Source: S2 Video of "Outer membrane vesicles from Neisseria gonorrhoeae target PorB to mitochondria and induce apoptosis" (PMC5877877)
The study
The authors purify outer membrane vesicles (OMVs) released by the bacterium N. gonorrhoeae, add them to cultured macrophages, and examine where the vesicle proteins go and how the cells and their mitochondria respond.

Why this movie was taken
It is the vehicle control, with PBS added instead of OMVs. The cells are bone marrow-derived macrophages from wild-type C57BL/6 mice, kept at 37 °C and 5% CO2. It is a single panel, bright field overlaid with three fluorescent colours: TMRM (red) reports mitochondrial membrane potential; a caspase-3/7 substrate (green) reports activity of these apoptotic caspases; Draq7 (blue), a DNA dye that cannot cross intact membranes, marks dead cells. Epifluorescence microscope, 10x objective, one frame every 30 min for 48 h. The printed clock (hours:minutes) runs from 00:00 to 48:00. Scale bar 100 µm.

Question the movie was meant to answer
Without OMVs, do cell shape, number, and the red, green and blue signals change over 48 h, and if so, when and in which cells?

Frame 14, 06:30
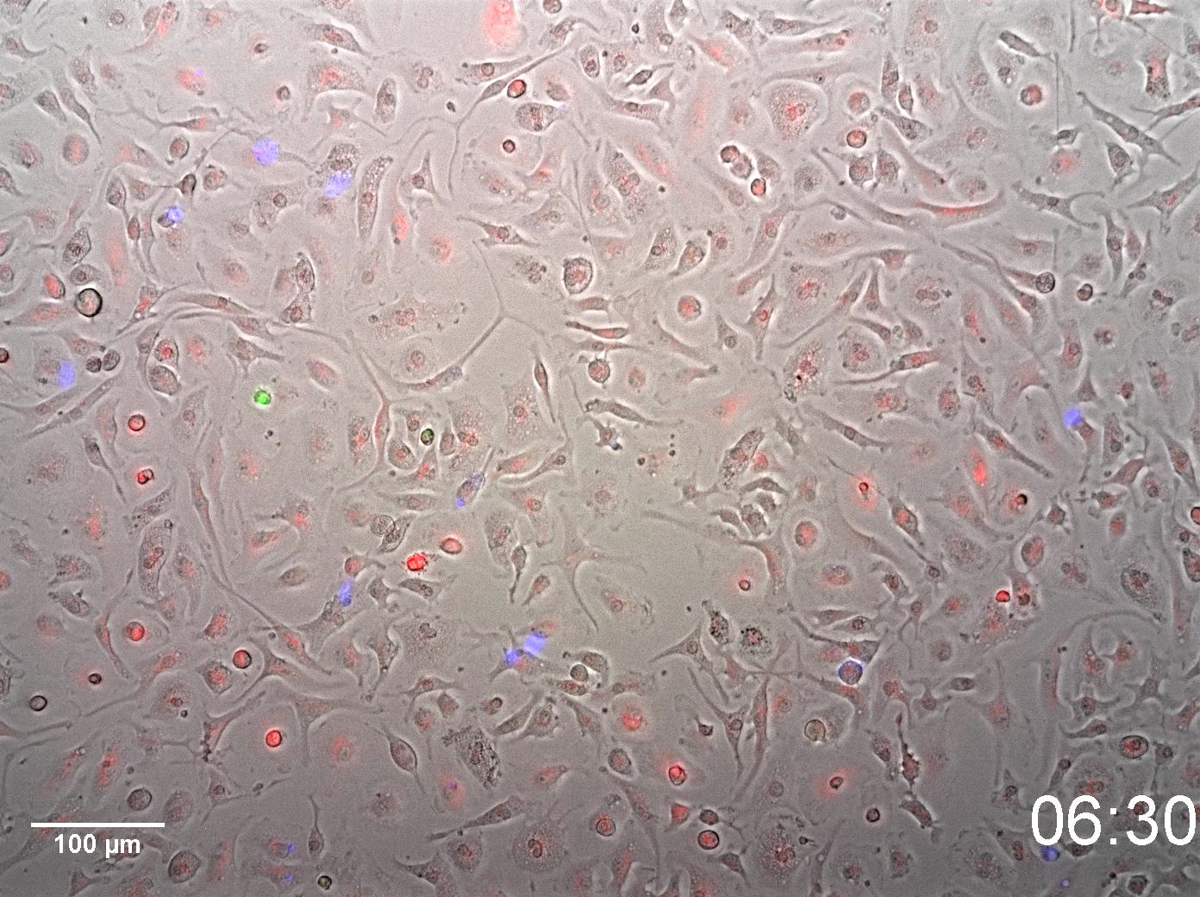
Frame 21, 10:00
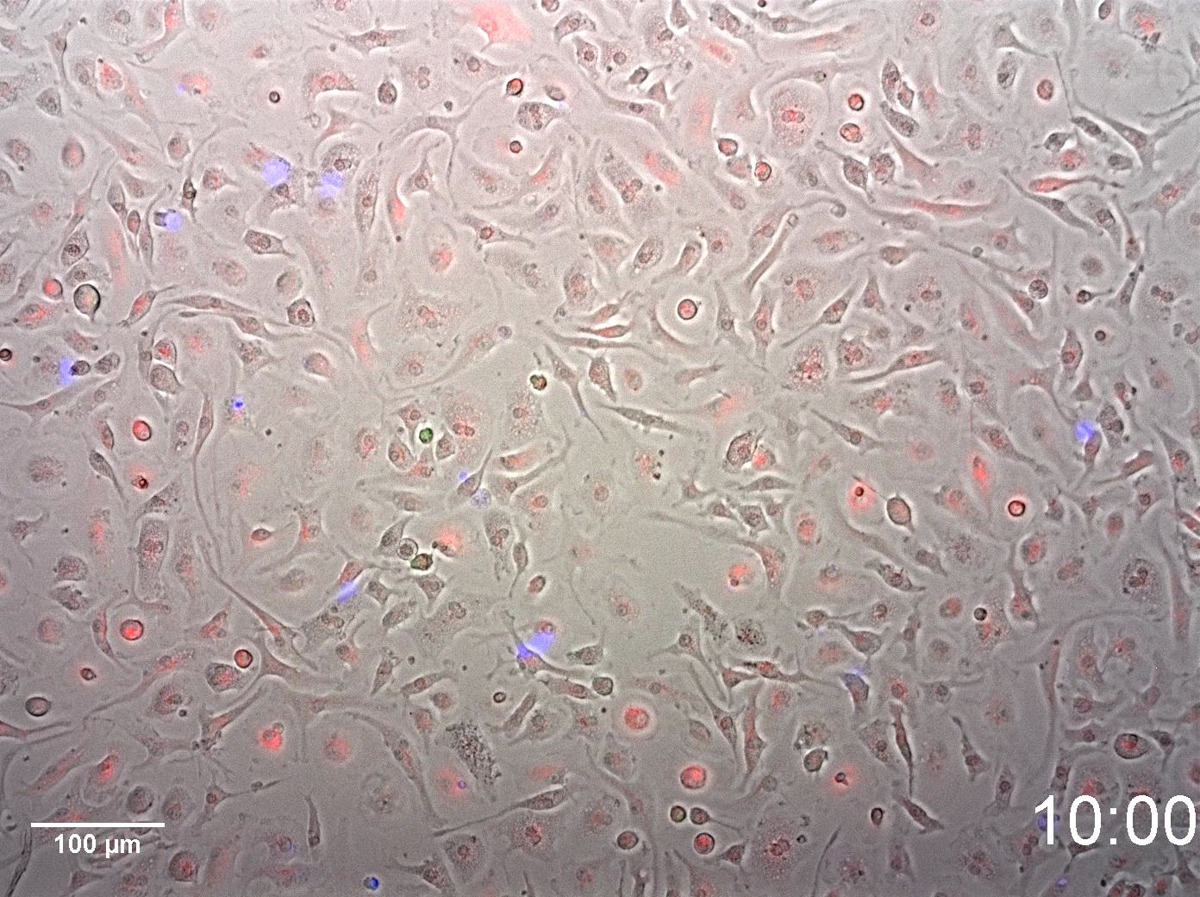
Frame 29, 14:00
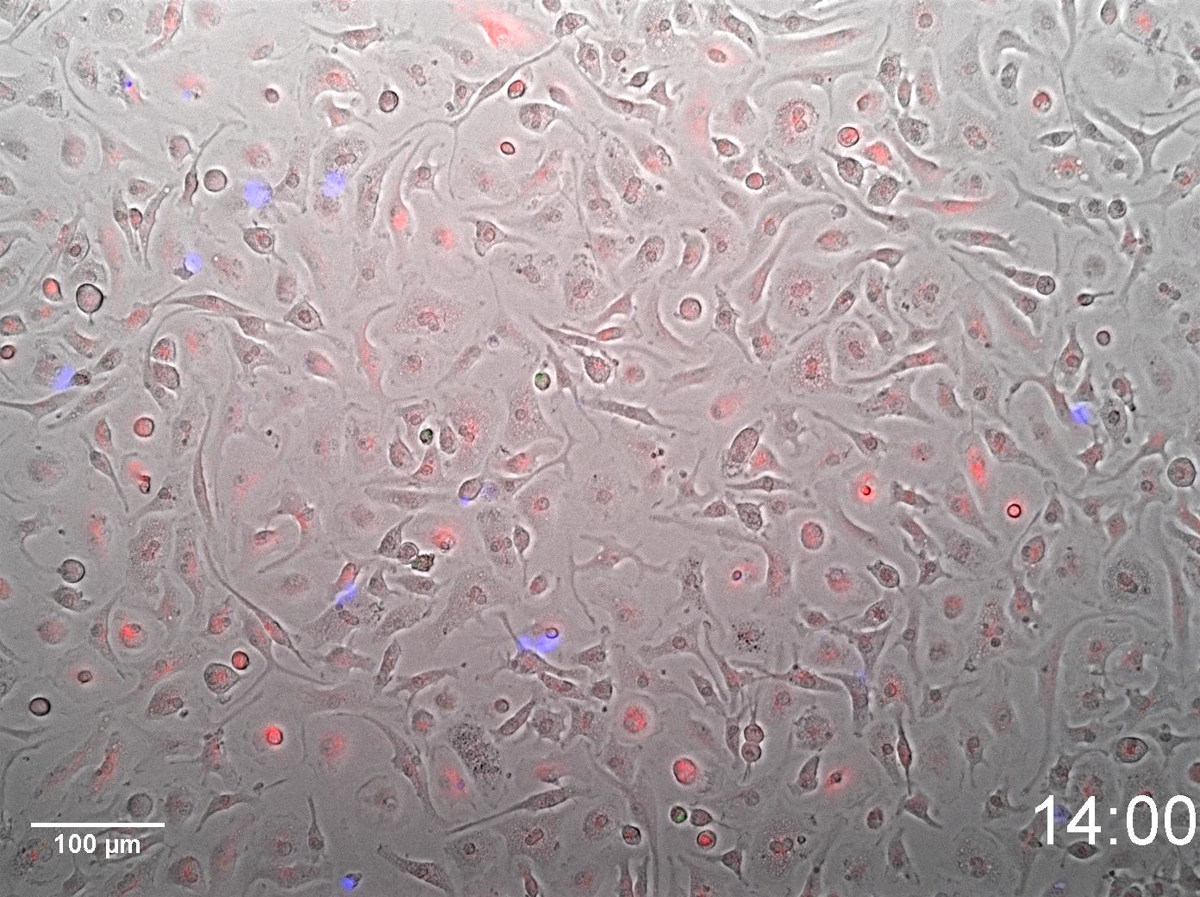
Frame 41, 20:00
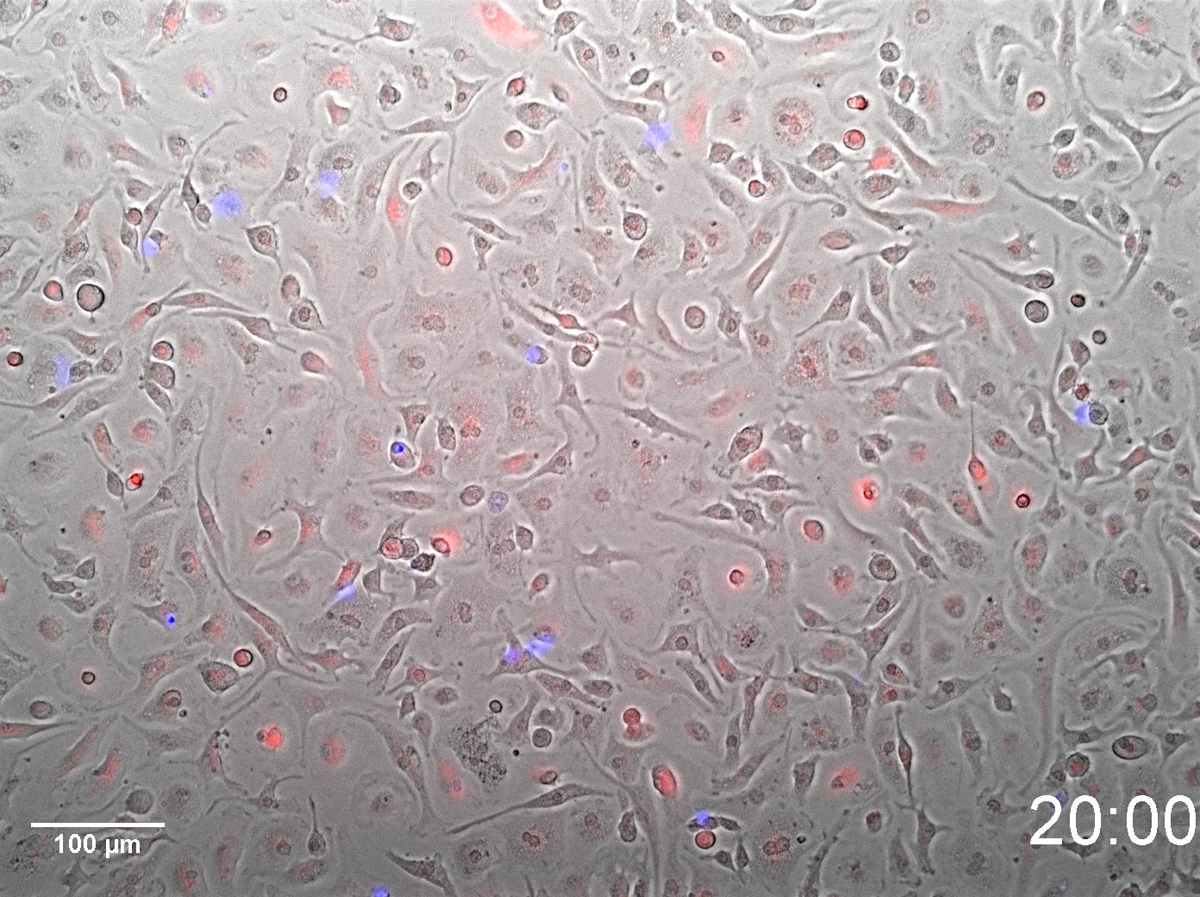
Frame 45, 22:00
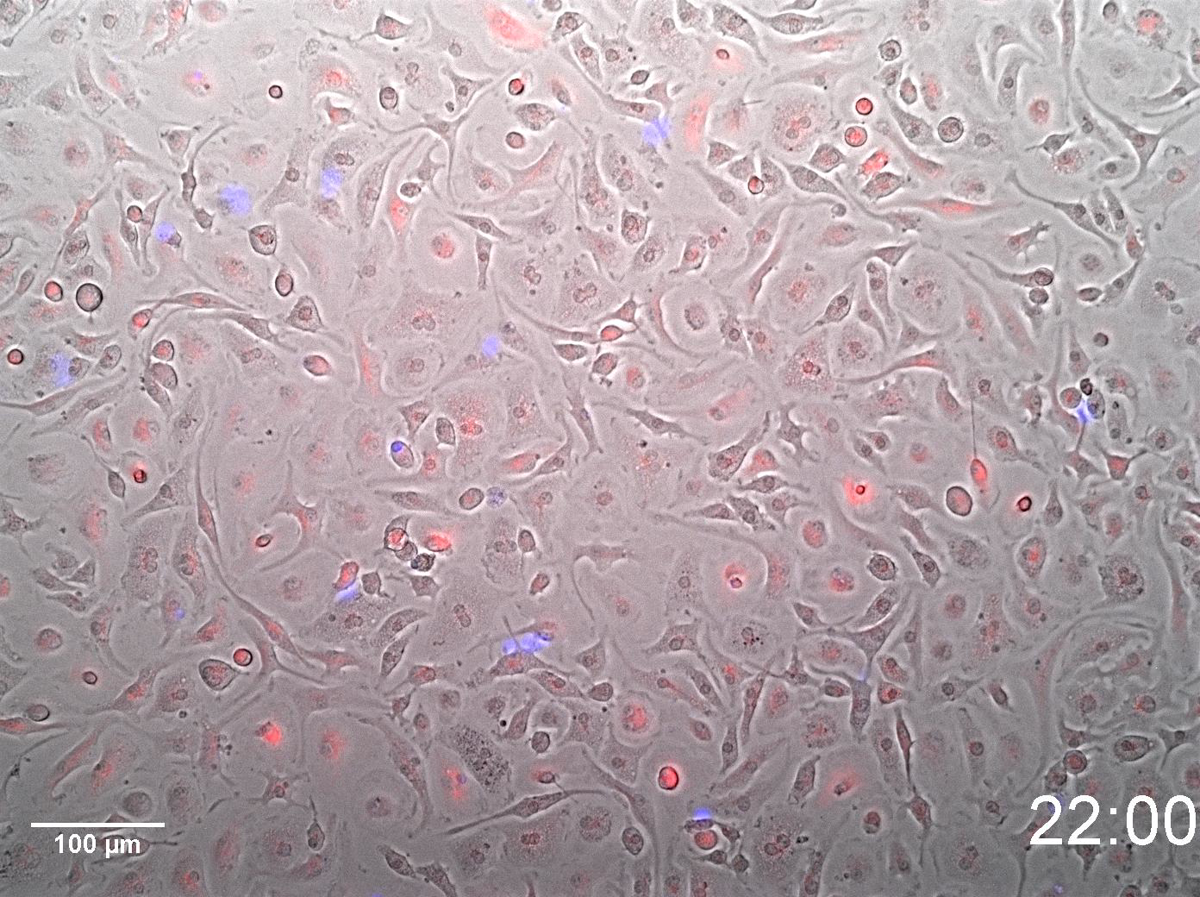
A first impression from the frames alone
Macrophages leave touching caspase-positive cells uneaten for hours; corpses shift into neighbours only after Draq7 entry. Seen: several apoptotic macrophages sit for 4 to more than 10 h with low TMRM and caspase-3/7 signal while touching or lying close to spread, polarized macrophages. One waits more than 16 h from depolarization to Draq7. Their bodies shift by about 20 µm and come to lie in or over a TMRM-positive neighbour usually within 0.5-2 h after Draq7 appears (09:00-10:00, 17:00-18:00, 34:30-35:30, 45:30-46:00). Known: phosphatidylserine exposure normally prompts uptake before lysis, and macrophages are professional efferocytes. Inference: in this culture the trigger for uptake or detachment may come with membrane failure rather than caspase activity. Either eat-me exposure is late, don't-eat-me signals persist, or corpses only detach once lysed. If so, death in such assays reads as secondary necrosis because clearance is late.

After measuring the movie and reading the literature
Some dead macrophages move only after leaking
In one untreated culture, 9 of 10 measurable dying macrophages shifted further after their outer membrane leaked than before, and 5 were clearly swallowed by a neighbour after leaking, but one was swallowed with no visible leak and the shift did not repeat in the treated culture.

Apoptotic cells are usually thought to be eaten before they leak. The first reader saw dying macrophages in this PBS control wait beside living ones and shift or be taken up only after Draq7 entered.

The test that matters most for a general rule came out against it. In the OMV movie, eight corpses moved 2.35 px before Draq7 and 6.1 px after (p=0.87), and a bright-field check on eleven agrees (p=0.64). What follows holds for one PBS movie only.

There, the named cases are real. One cell keeps caspase signal for about 12 h between living macrophages, leaks at f35 and is inside its neighbour by f38-39. Another lies beside a neighbour from f55, leaks at f70 and is taken up by about f73. The cluster cell waits 16 h from TMRM loss to Draq7. Ten of ten interior caspase tracks of two or more frames end as Draq7 appears. Displacement is larger after Draq7 in nine of ten corpses, median 1.5 µm against 15 µm (p=0.004). A check that ignores the dyes finds that the spot where the corpse lay changes more after Draq7 in eight of twelve, beyond random places in the same frames (p=0.005), but not in E5, E7, N28 or N33.

Waiting is not universal. Only six of ten stayed within 3 px beforehand; N15, N28 and E13 moved before leaking. Clear uptake after Draq7 was seen in five of fourteen deaths. One corpse, N16, was swallowed with no Draq7 above background. A corpse eaten intact cannot take up Draq7, so any list anchored on Draq7 favours late uptake; the bright-field search meant to correct this would miss quick events.

I favour loosening of stuck corpses at secondary necrosis, then carriage or engulfment by moving neighbours. Neither adhesion nor eat-me signals were measured, so this is inference. Annexin V, confocal sections and minute-scale frames would decide.

The source passages and Figs 8, 9, 10 and S3 give the order TMRM loss, caspase, Draq7 and population percentages, with nothing on corpse movement or uptake. The nearest opened paper, PMC5319838, already links DRAQ7 uptake to macrophage detachment and shows macrophages taking up dead infected ones. What remains is the per-corpse timing in unchallenged mouse cells: a new case of a known kind.

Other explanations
1) Membrane failure creates an uptake signal (about 18%). For: E5 and E11 lay beside neighbours for hours and were taken up within 0.5-2 h of Draq7. Against: only 5 of 14 clearly taken up, free drift of E7 and E13, N16, no shift in OMV. Needs annexin V or receptor blockade; not testable here.
2) Dye selection (about 25%). A corpse swallowed intact cannot take up Draq7, so a Draq7-anchored list favours late uptake. For: N16. Against: of 36 dark-body tracks found by bright field alone, mostly living round cells, N16 was the only clear early-eaten corpse. That search would miss uptake within one 30-min interval.
3) Already inside a phagosome while caspase-positive (about 7%). Against: E5 and E11 look like separate rimmed bodies and later cross into the neighbour. 10x epifluorescence cannot exclude it.
4) Artefact of switching from green to blue tracking: unlikely, since the bright-field check agrees for 8 of 12, though not for E5, E7, N28 and N33.

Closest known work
Nearest: PMC5319838 (opened, passages), time-lapse of human macrophages: DRAQ7 uptake time correlates with detachment, cisplatin death is apparent well before DRAQ7, and other macrophages internalise dead infected cells. Left as new: unchallenged mouse BMDMs with a caspase reporter, and per-corpse displacement and uptake timed from Draq7.
PMC6396166 (opened, passages): BMDMs engulf added apoptotic and necrotic thymocytes equally well; speaks against a general need for leakage; differs in using added thymocytes.
PMC12528690 (opened, passages): apoptotic adherent cells leave anchored footprints; how they detach is called unclear; no Draq7-timed uptake in the passages.
PMC5797608 (opened, passages): clearance review, no match in them.
PMC7612538 (opened, but the words searched returned no passage): abstract only, caspase and clearance reporter in flies.
PMC10657445, PMC9754625 (not opened, abstracts): NINJ1 and membrane rupture.

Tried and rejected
First displacement measure had a larger search radius after Draq7 than before; replaced. Dark-body tracking hopped to neighbours. Weak green tracks by the OMV clock (peak about 18-26) judged overlay artefacts. Bright-field darkening at Draq7: mixed. Low motility as the reason for no shift in OMV: not supported. PBS against OMV: post-Draq7 net displacement differs (19.4 vs 6.1 px, p=0.012), but the bright-field drop does not (p=0.07), so no OMV effect is claimed. O7, O8 and O11 have no matched displacement; N28 and B117 likewise in PBS. Literature searches found no direct report of uptake timed to membrane failure.

